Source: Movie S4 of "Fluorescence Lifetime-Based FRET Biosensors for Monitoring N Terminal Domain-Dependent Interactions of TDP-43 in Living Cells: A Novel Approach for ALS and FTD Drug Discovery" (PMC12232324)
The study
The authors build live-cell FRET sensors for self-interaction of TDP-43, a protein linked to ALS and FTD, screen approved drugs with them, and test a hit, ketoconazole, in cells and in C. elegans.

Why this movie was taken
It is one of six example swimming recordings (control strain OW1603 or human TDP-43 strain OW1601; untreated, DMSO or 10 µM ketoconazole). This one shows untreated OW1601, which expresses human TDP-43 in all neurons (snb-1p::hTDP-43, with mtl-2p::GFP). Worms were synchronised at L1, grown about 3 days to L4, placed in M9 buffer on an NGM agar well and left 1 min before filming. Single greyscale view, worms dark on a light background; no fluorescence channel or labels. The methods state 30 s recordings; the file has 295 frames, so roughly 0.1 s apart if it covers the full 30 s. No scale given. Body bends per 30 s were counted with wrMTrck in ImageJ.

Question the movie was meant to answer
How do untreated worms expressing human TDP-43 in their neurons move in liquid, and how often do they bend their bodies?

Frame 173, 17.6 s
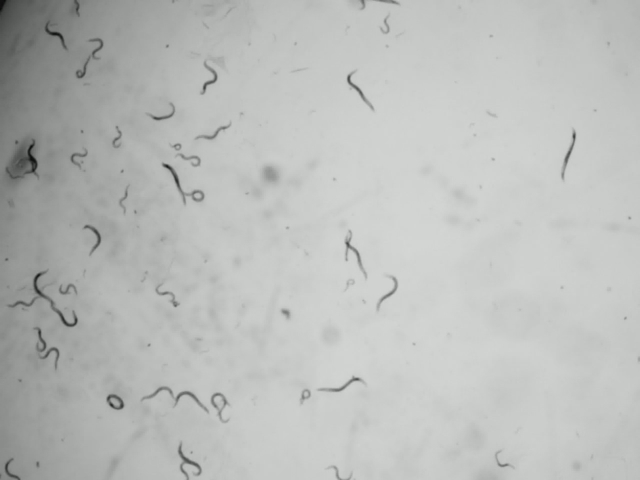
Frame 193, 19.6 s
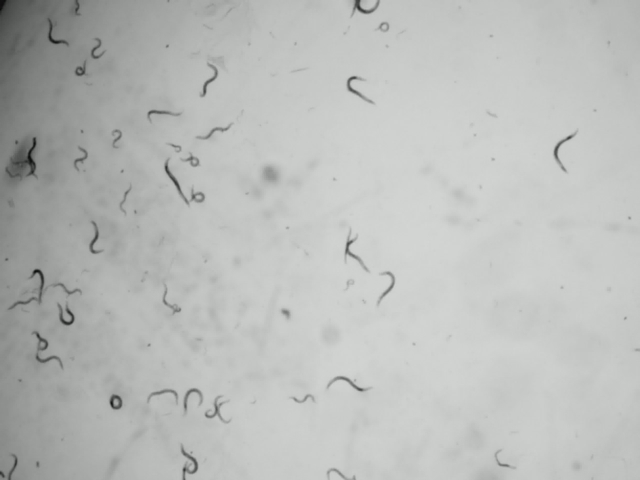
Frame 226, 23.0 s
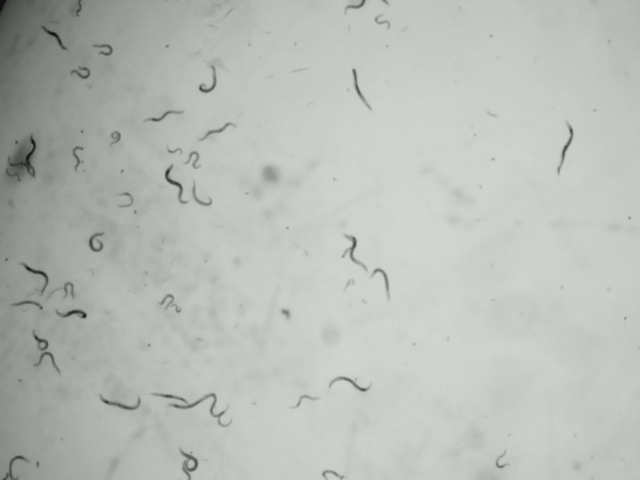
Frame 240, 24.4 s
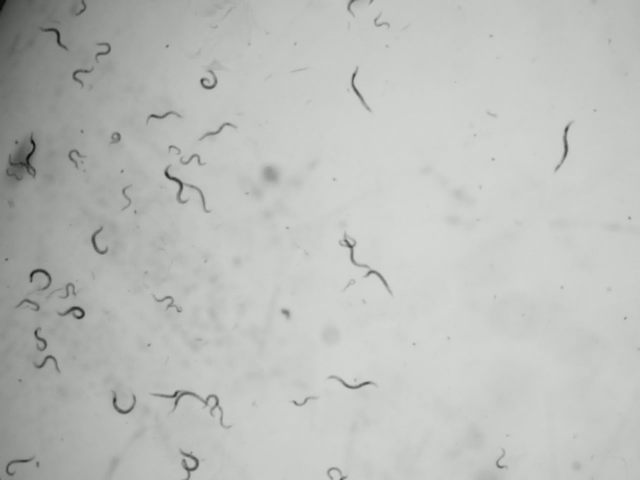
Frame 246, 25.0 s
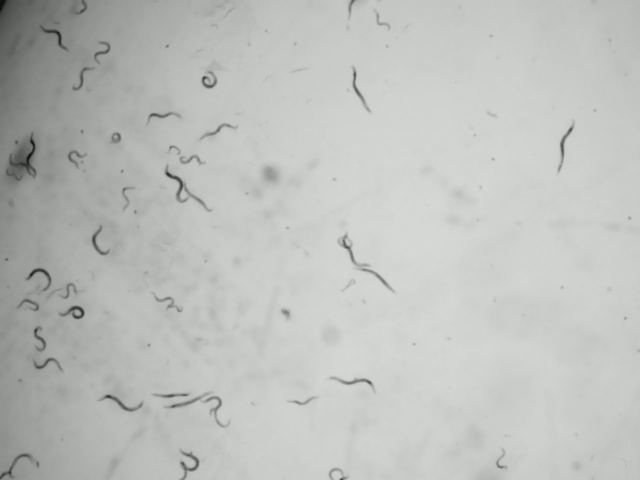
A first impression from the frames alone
A complete, correctly ordered swim-like cycle stretched to about 10 s. Frames: this worm is an open C at about 16-17.6 s. It hooks at its upper end by 18.0 s and is an S at 18.8 s. The bend then deepens at the lower end (19.6-20.5 s) and closes to a near-ring on the opposite side (21.4-23 s). It reopens as an opposite C (24-25.7 s), passes through an S at 26.5 s and is hooked back toward the first side by 27.3 s. Known: the control companion takes about one second per cycle. Inference: the order of postures is kept while the clock runs roughly ten times slower. That fits a slowed rhythm generator with intact segmental phase coupling better than random mistiming. The notes stress irregularity and do not describe this ordered slow cycle.

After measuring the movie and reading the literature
Slow TDP-43 worm reverses its body wave mid-"cycle"
The one worm said to make a slow but normal swimming cycle in fact sends a bend from its lower end to its upper end and then sends the next bend the opposite way, although 7 of 10 measurable worms in the same movie do make slow waves that keep one direction.

Two things could not be tested: which end of the target worm is the head (tried, inconclusive), and any neural cause.

A swimming nematode passes a bend along its body. In forward swimming each bend starts at the head; in reverse swimming, at the tail. The first reader saw one TDP-43 worm pass through C, S, ring, opposite C, S and hook over ten seconds and read one normal cycle run ten times too slowly.

The postures are there. Plotting midline curvature against time shows the order is not. The bend of frame 171 starts near the lower tip and climbs, reaching the upper tip at about frame 216. Its replacement starts at the upper tip near frame 250 and descends, reaching three-quarters of the body by frame 291. Wave velocity is about -0.12 body lengths per second before the near-ring and about +0.1 after. The two S shapes should be mirror images; they have the same handedness. Net progress round the posture loop is -0.22 of 1.25 cycles. Against this reading, the early C does mirror the later C, and only one 3-s window after the turn passes the surrogate threshold. The sampled stills hid a change of wave direction, in this one worm; a backward-to-forward switch is inferred.

The broader intuition survives in part. In this movie 7 of 10 measurable worms hold one wave direction, at periods of about 4-10 s. The paper's bend counts already imply such slowness (Fig. 6). A uniformly slowed clock should leave phase lag unchanged. It exceeds all 7 moving controls in 9 of 10 worms here and 6 of 7 with DMSO (after a post-hoc removal of two non-swimming tracks). But only 4 of 9 ketoconazole-treated worms do so, and wave speed over frequency suggests a difference of just 1.3- to 1.4-fold. Floor contact, blur in fast controls, worm size and one movie per condition remain. I treat it as a lead.

Direction switches also appear in 2 of 9 other worms here and 3 of 6 controls, some doubtful through tracking loss. Reverse swimming is catalogued wild-type behaviour, and slower waves with higher body wave number are reported in ageing. The strain's original description gives reduced thrashing and coiling without wave analysis. The source paper gives bend counts only.

Verdict: postures confirmed; ordered cycle wrong for this worm; kept order true of many neighbours; unchanged phase lag not supported; ordinary in kind.

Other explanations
(a) One complete ordered slow cycle (first reader): for - C at 164-170 mirrors 242-244; against - direction flips, same-handed S, net winding -0.22. 0.04.
(b) Standing bend or random mistiming: against - monotonic zero-crossings over 0.8 body length in 45 frames, correlations above surrogate. 0.04.
(c) End-label swap around the ring: the mask closed into a ring at 204-206 and 217-228, so this needed checking; endpoints stay upper/lower at frames 191, 211, 241 (y 222, 227, 227 against 253, 238, 249) and the raw frames show the free upper tip throughout. 0.02.
(d) Roll of the body changing apparent handedness: not excluded from one view; foreshortening occurs at 77-84, not seen at 160-275. 0.05 as a contributor.
For the larger lag: (e) fast controls sampled at 10 fps and blurred - synthetic noisy waves are recovered correctly but blur was not modelled; (f) contact with the agar floor could impose a crawl-like wave; (g) worm size and age differ between movies. None excluded.

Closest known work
Nearest by strain: PMC10163325 (opened), same OW1601/OW1603: reduced thrashing, coiling, uncoordinated crawling, shrinker; no wave direction, lag or kymograph.
Nearest by phenomenon: PMC4102393 CeleST (opened): defines reverse swimming as a switch of stripe slant on the curvature map; wild type reverses briefly, glr-1 more often; with age wave rate falls and body wave number rises. Not TDP-43.
PMC4277086 (opened): slower, shorter waves under mechanical load. PMC10939432 (opened): eigenworm rings of wild-type swimming. PMC5780042 (opened): opposing waves in one worm after nerve-cord lesions. PMC12223791 (opened): unc-10 L4 curling and low wave initiation. PMC5780044 (hit only, a check, not opened): separate forward and backward oscillators.
Left as new: only the description of wave direction and a possibly larger phase lag in this TDP-43 strain.

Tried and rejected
Complex-PCA lag: controls 0.01-0.38, main 0.30-1.66, same direction but unreliable with tracking loss; replaced by cross-spectral slope checked on synthetic waves, whose 10-s windows floor frequency near 0.1 Hz. Mann-Whitney as printed (p 0.045 main, 0.020 main plus S5) includes two S3 tracks that are not swimmers, a motionless worm at 611,31 and an agar mark near 198,338. Dropping them is post hoc; counting by hand gives U = 67 of 70 for main against control, no p recomputed. Several worms share a dish, so they are not independent replicates. Intensity and width profiles did not identify the head. Fixed-mode phase ratio unreliable in controls.

